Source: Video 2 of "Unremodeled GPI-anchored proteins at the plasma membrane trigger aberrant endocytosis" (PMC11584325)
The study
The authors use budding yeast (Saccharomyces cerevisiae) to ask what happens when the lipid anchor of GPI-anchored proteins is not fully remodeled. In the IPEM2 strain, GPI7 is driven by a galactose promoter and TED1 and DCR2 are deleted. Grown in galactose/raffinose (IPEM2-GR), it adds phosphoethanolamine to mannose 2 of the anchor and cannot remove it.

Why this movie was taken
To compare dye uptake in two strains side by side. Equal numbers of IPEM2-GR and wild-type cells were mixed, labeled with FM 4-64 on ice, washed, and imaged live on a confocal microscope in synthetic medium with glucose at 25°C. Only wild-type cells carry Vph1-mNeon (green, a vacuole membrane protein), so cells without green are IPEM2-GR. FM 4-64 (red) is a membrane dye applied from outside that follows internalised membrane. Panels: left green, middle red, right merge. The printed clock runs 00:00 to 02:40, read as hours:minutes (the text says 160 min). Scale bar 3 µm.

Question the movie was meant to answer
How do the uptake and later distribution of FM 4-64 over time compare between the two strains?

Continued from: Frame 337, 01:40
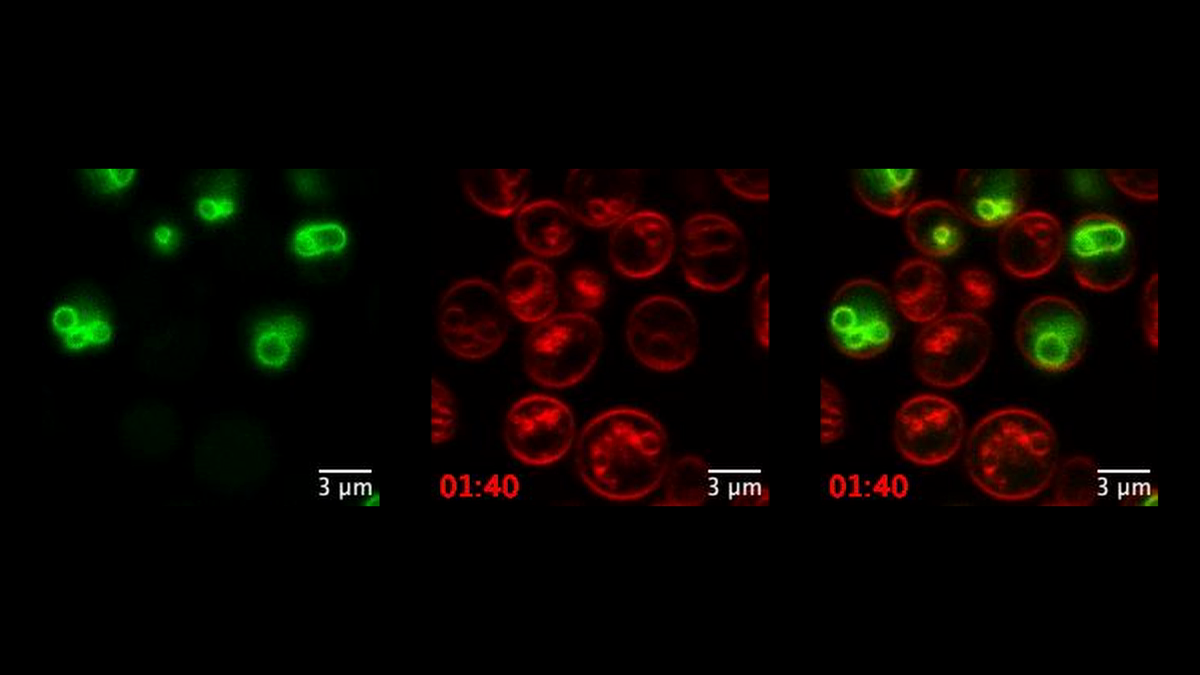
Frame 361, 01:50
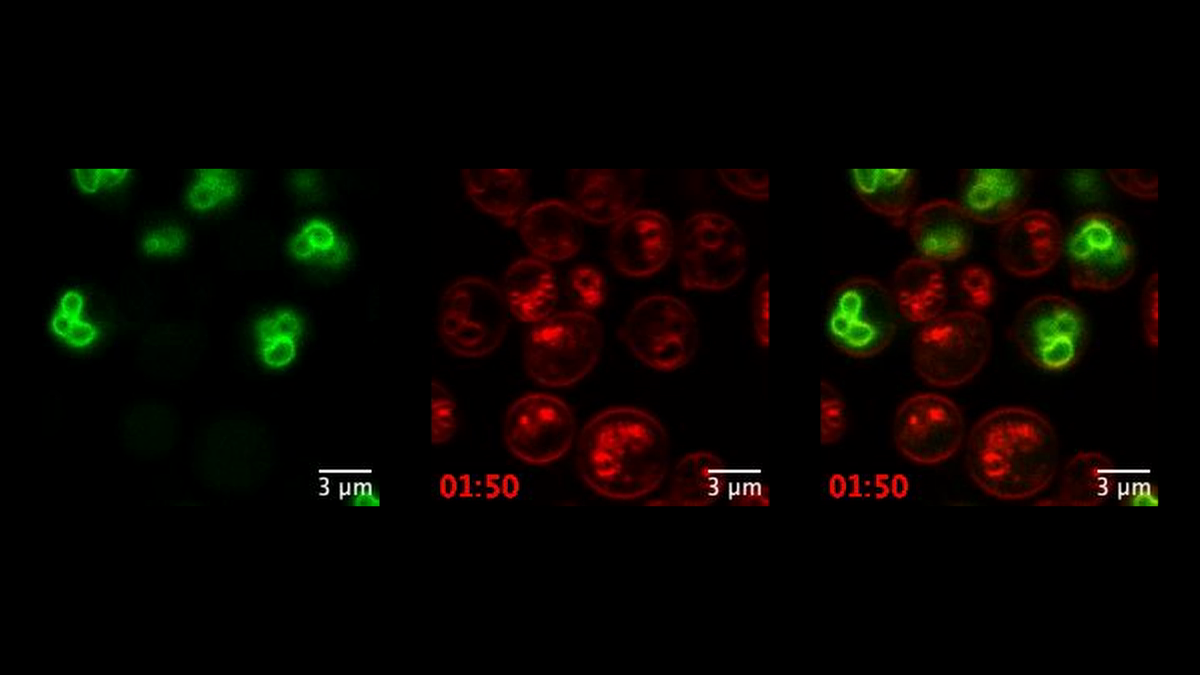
FM 4-64 remains split between two patterns: smooth vacuole membranes in wild-type cells, and bright, compact compartments in IPEM2-GR cells. In wild-type cells the dye follows the vacuole as it rearranges, with rings matching the lobes of the clustered vacuole and a bright ring on the lower lobe of a cell whose vacuole looked single at 100 minutes. The elongated vacuole now appears as unequal lobes; rotation or fission could explain either change.

In IPEM2-GR cells, the round cell's many small profiles give way to a few bright spots, and the largest cell's gather on one side. Clustered or coalescing compartments would fit, but the smallest cell's patch now resolves into a ring more than 1 µm across beside a bright spot, so vacuole membrane is probably labelled too. Striped puncta in a neighbour probably reflect movement during scanning, not many separate endosomes.

Rims dim in both strains, so this step alone cannot show faster surface clearance. Small bulges on three wild-type cells, one of them faint, may be new buds.

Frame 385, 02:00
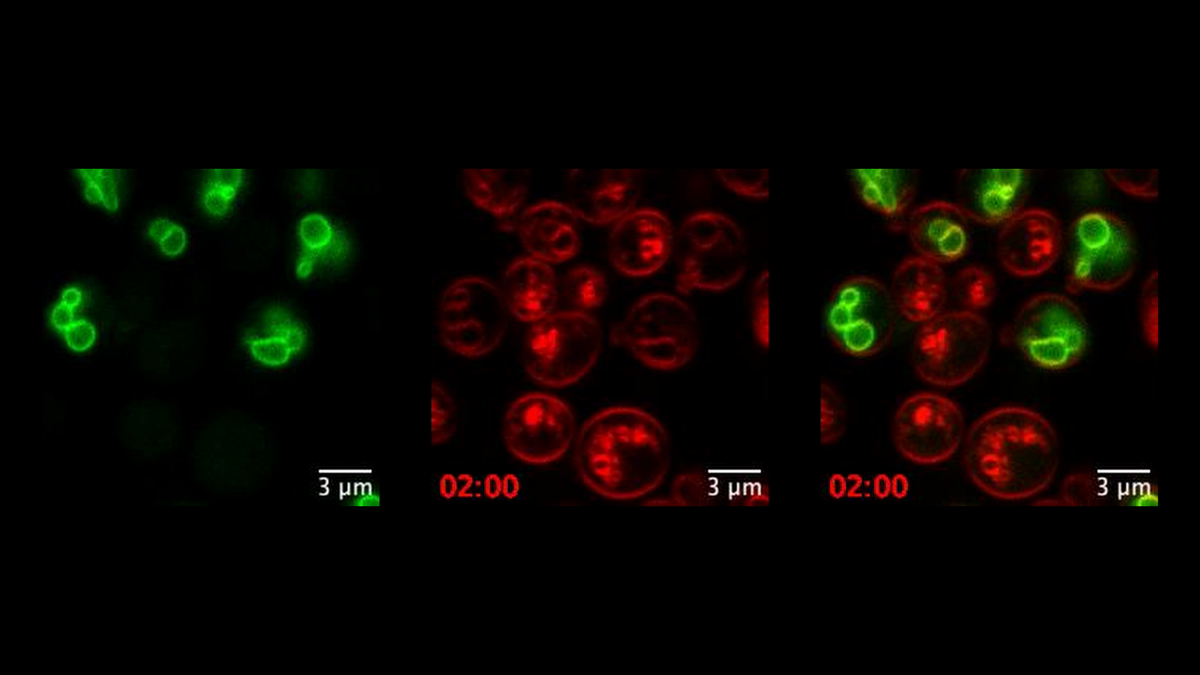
At two hours wild-type cells probably start passing vacuole to their daughters, while IPEM2-GR cells still concentrate dye in bright clusters. Three wild-type vacuoles now extend toward the bulges suspected as buds: one sends a small Vph1-mNeon lobe to the bulge's base, and the other two draw out a pointed tip toward their own. In budding yeast Myo2 pulls vacuole along actin cables into the bud, so this supports budding, though transfer is not visible. In the small wild-type cell, already labelled on its vacuole earlier, a diffuse Vph1-mNeon disc resolves into two lobes, both outlined by FM 4-64.

In IPEM2-GR cells, the oval cell's patch grows larger and brighter, and the round cell's separate spots give way to one dominant mass. The largest cell has beads and small loops bordering a dark space. Fragmented vacuole fits these well, although clustered endosomes could contribute. The smallest cell loses its ring, so that structure remains unidentified.

Rims brighten again by about 30% in both strains, so the dimming at 110 minutes was not lasting dye clearance.

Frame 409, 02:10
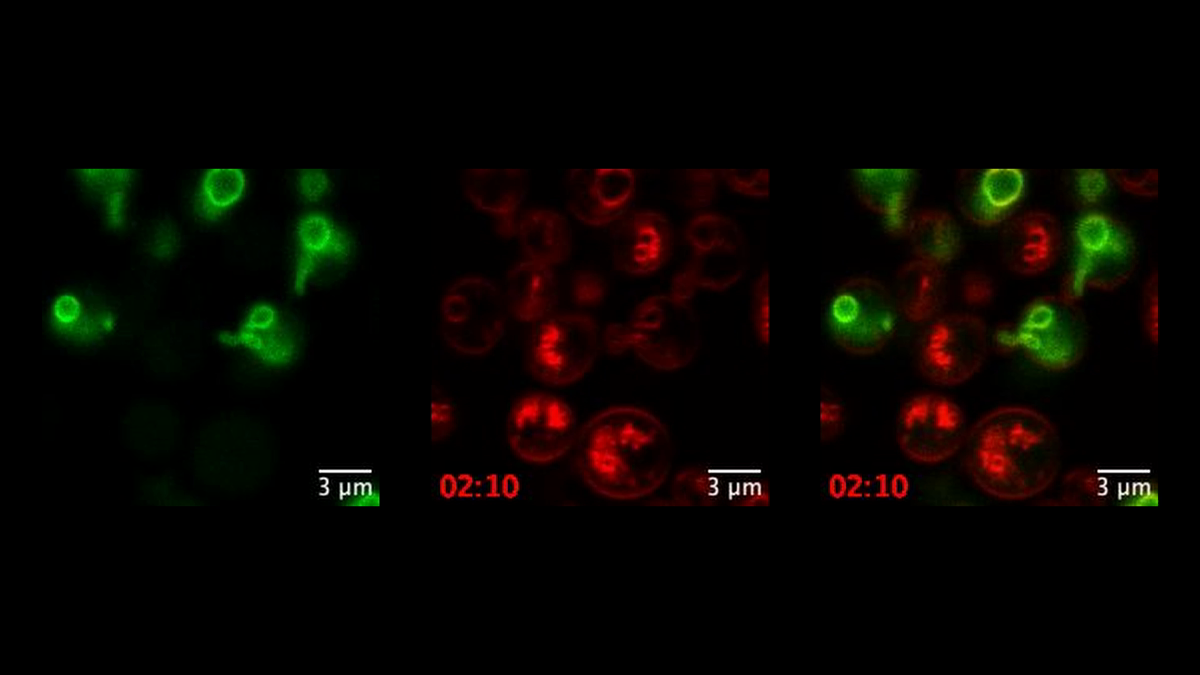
Wild-type cells are now passing vacuole to their daughters, which turns the transfer suspected at two hours into a visible event. In one, a narrow Vph1-mNeon extension crosses the neck and enters the bud. In a second, the small lobe has become a long, tapered projection reaching toward its bud, and in a third a blurred Vph1-mNeon column runs from the mother into its bulge. These look like the segregation structures known from yeast vacuole inheritance, in which Myo2 hauls membrane along actin cables. Faint FM 4-64 lines run through the first cell's neck, so endocytosed dye probably travels with the vacuole.

In IPEM2-GR cells, the round cell's single mass now appears as two irregular masses, the oval cell's patch as a curved, beaded band, and a neighbour's cluster as small loops around dark lumens. The loops measure roughly 0.6 to 0.9 µm across and adjoin one another, as do the dye-bound rings its authors call fragmented vacuoles in this study's z-stack of the strain. Small vacuole lobes are therefore more likely than swollen endosomes, though not proven. Rims dim in both strains and several cells blur, so focus has shifted, yet the IPEM2-GR clusters stay the brightest dye pool.

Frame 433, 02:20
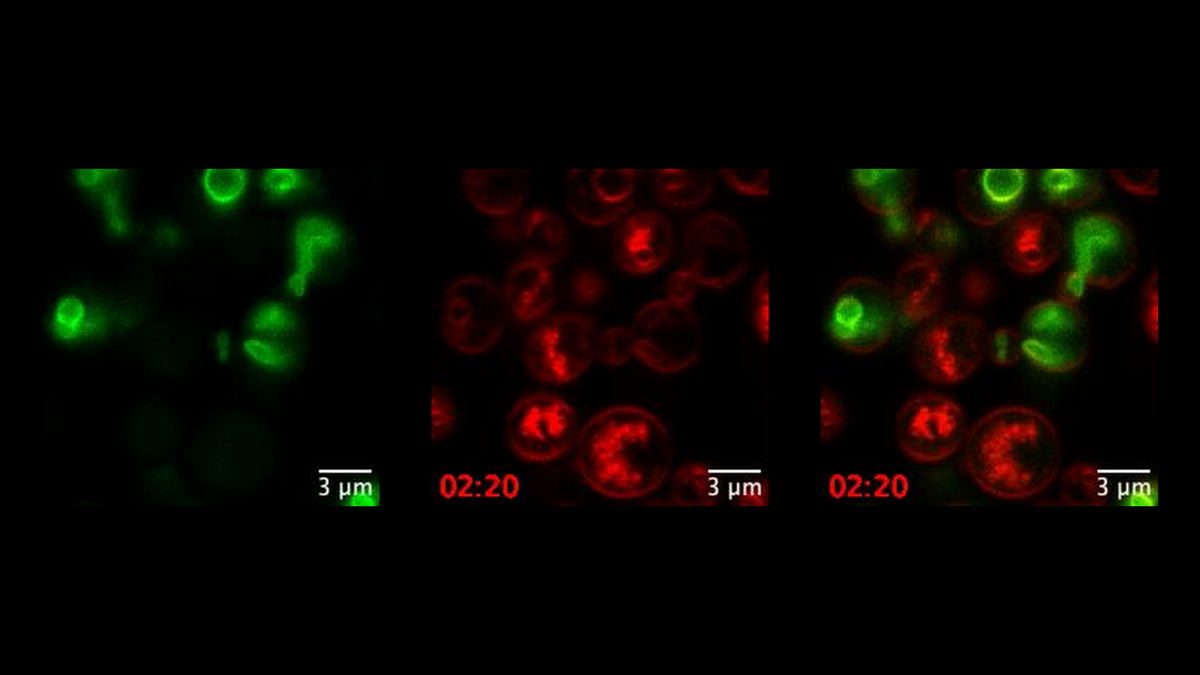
Wild-type daughters now hold inherited vacuole. In the cell whose vacuole crossed the neck by 130 minutes, small Vph1-mNeon bodies lie inside the bud with no visible link to the mother's vacuole, where an elongated lobe still points at the neck. The segregation structure has probably broken by fission, as in known yeast vacuole inheritance, though a thin or out-of-plane bridge could persist. In the second budding cell, the tapered projection now enters the bud and ends in a small rounded lobe, so its transfer is visible too but still connected. The third mother's blurred Vph1-mNeon column also ends in a brighter tip inside its bud.

IPEM2-GR cells keep rearranging their bright internal dye without spreading it into smooth vacuole rings. The largest cell's separate masses now form a granular crescent around a dark space, the round cell's curve around a small dark gap, and the neighbour keeps one clear loop beside a dense patch. Fragmented vacuole fits this, and endosomes packed against a vacuole could look similar. Their rims persist, so surface dye remains after 140 minutes.

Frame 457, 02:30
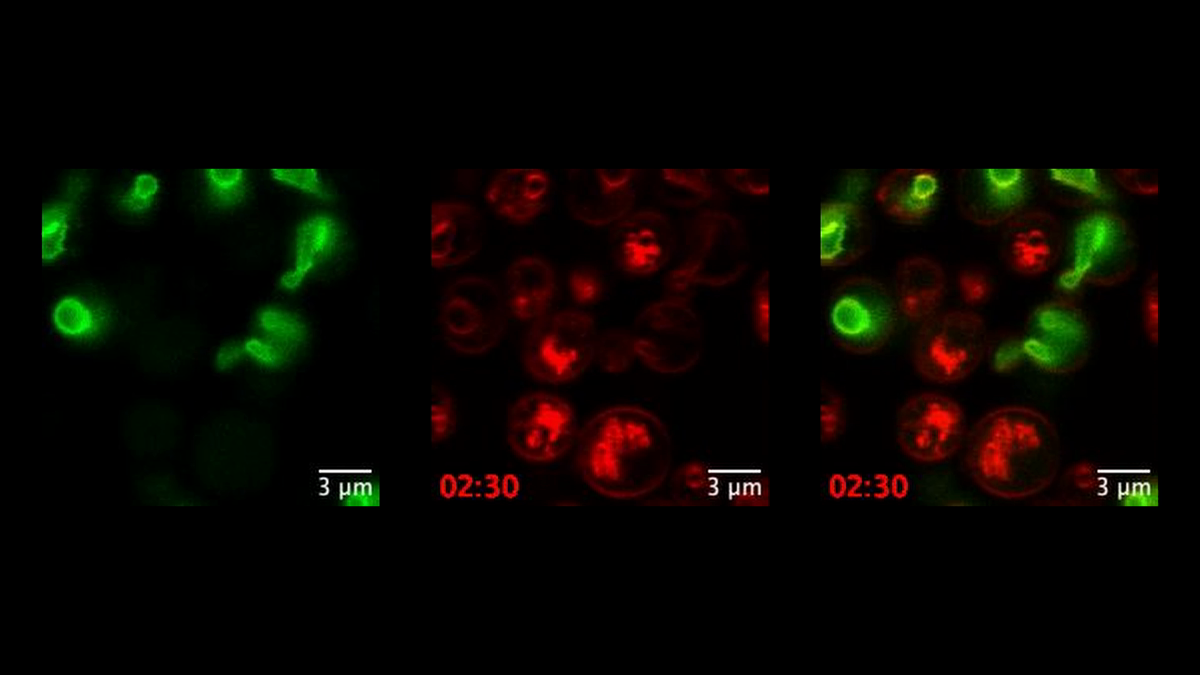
IPEM2-GR cells still hold internalised FM 4-64 in dense, uneven compartments after 150 minutes. The oval cell's beaded band is now a compact, branched mass, and the largest cell's crescent has contracted into a thicker block beside the dark space. The round cell and its neighbour show small loops around dark lumens next to bright material. Both cells therefore seem to contain several membrane-bound compartments, but without a vacuole marker, swollen or clustered endosomes and small vacuole lobes remain possible.

In wild-type cells, vacuole inheritance continues. One tapered Vph1-mNeon projection is now sharper and still ends in a rounded lobe in the bud. In the other budding cell, Vph1-mNeon again reaches from the mother's lobe toward the bud's vacuole, so the fission inferred at 140 minutes was probably a bridge out of focus. Another wild-type vacuole changes from a small ring with a side lobe to one larger ring matched by dye; fusion or rotation could explain this.

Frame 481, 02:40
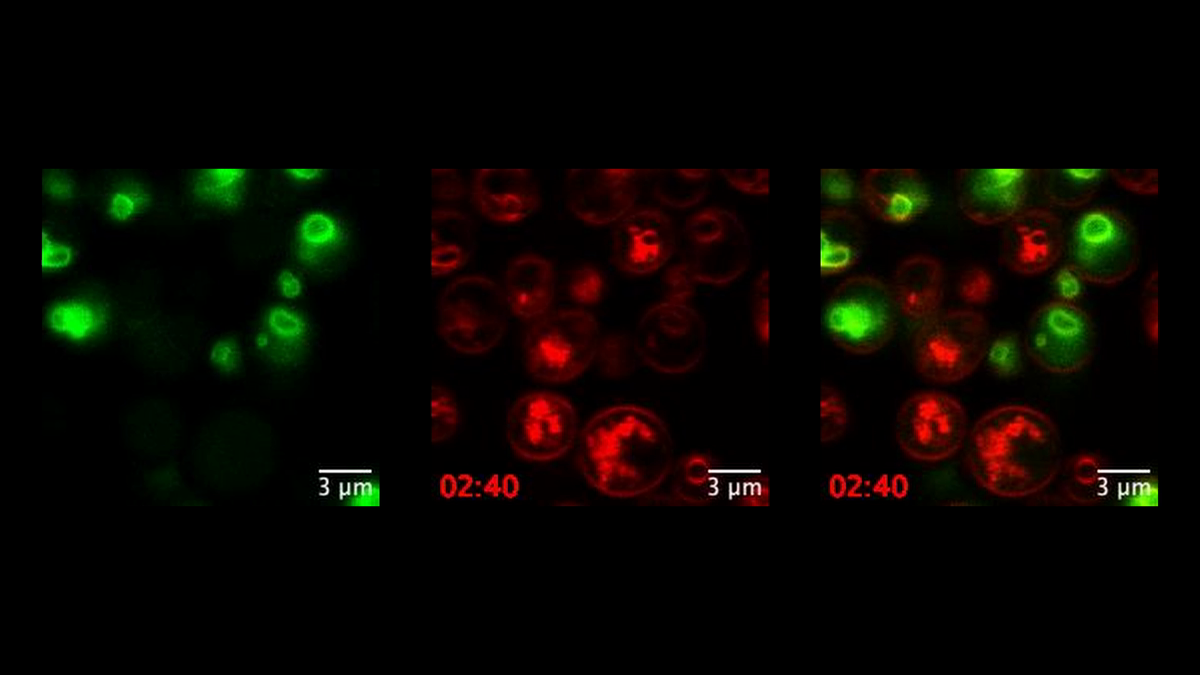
Wild-type vacuole inheritance now looks close to complete. Both tapered Vph1-mNeon projections are gone; each mother has a rounded vacuole set back from the neck, and each bud holds its own small vacuole. Rounding on both sides suggests that fission released a membrane under tension, which is stronger evidence for separation than the gap at 140 minutes, though a thin bridge out of focus remains possible. One mother also has a small Vph1-mNeon body near the neck, perhaps left from the projection. FM 4-64 faintly outlines both mother vacuoles. Another wild-type vacuole changes from ring to bright mass, probably by rotation or clustering of lobes.

IPEM2-GR cells still hold bright, lumpy internal dye at 160 minutes. The largest cell's block spreads into a granular crescent around the dark space, and one round cell keeps a small loop while another loses its own. Over the last three time points their interiors are about five times as bright as wild-type interiors in this plane, against about 1.4 times in the first ten minutes. Rims retain about half of their early brightness in IPEM2-GR cells and somewhat under half in wild-type cells, a small difference that focus and nearby bright internal dye could produce. Fragmented vacuole, which the authors report in this strain, is the likeliest home for much of the retained dye; an endosomal share remains possible without a marker.

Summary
FM 4-64 enters yeast by endocytosis, then passes through endosomes to the vacuole membrane, with some recycled to the surface. At 00:00 both strains held most dye in the plasma membrane and had a few internal spots, but IPEM2-GR rims began about 1.8 times as bright. By 00:06 more small endocytic structures appeared. In wild-type cells, faint dye lines began to follow Vph1-mNeon at 00:20, clear outlines formed by 00:50, and every followed vacuole was labelled by 01:10. Rims changed little until about 01:00.

IPEM2-GR cells also internalised dye, visibly by 00:30, but gathered it into patches and crescents between 00:50 and 01:20. From 01:40 to 02:40 these became the brightest dye pool: dense clusters and small loops around dark lumens. Their interiors went from about 1.4 to about five times wild-type brightness. Meanwhile, from 02:00, three wild-type mothers extended vacuole toward buds. Membrane entered the buds by 02:10–02:20, and in the two pairs followed to the end, mother and bud vacuoles looked separate by 02:40.

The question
The movie answers this partly. Both strains take up FM 4-64, and dye inside relative to dye at the rim rises similarly for the first hour, so no slower internalisation is shown in IPEM2-GR. Later distribution differs clearly: wild-type cells carry dye on smooth vacuole membranes (01:10, 01:20, 02:00), while IPEM2-GR cells concentrate it in irregular bright compartments (01:20, 02:00, 02:40). Slower surface clearance in IPEM2-GR is at most slight: at 02:40 rims kept 47–59% of their early brightness, against 30–43% in wild type, and ranges overlapped at earlier times such as 01:40. Large, equal dips and recoveries in both strains at 01:10 and 01:50 show how strongly focus or imaging affects rims. IPEM2-GR lacks a vacuole marker, so delayed traffic through endosomes and delivery to fragmented vacuoles cannot be separated here, although the study's z-stack of this strain favours fragments. The measures cover four IPEM2-GR and three wild-type cells in one plane, and cannot link the phenotype to a particular anchor modification.

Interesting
First, IPEM2-GR dye clusters border a dark space in the largest cell and form adjoining loops, roughly 0.6–1.3 µm across, elsewhere. They resemble the rings in the study's z-stack, described there as fragmented vacuoles. Vacuole fragments are the likeliest identity, with moderate confidence; endosomes attached to a vacuole could add to the signal. Altered sphingolipid metabolism fragments yeast vacuoles in other mutants (PMC10972560, PMC11530833), so a lipid-sorting cause is a guess worth testing. Vph1 in IPEM2-GR, with Vps10 or Snf7 markers and electron microscopy, would separate these.

Second, both strains keep rim dye at 02:40, well beyond the usual hour for a chase. Recycling, slow uptake during imaging, or residual dye could explain this. Confidence is moderate, since focus varies. Quantified z-stacks, a recycling mutant such as *rcy1Δ*, and Latrunculin A to block uptake would test it.

Third, three wild-type cells visibly budded and passed on vacuole, while I saw no clear bud arise on the followed IPEM2-GR cells; a small Vph1-negative body beside the largest one could be a bud or a neighbour coming into focus. Slower growth is possible, and would also slow dilution of old anchors after glucose addition. Wild-type buds, by contrast, draw off some labelled membrane. Confidence is low with so few cells; longer brightfield movies of many cells, with growth curves, would test it.

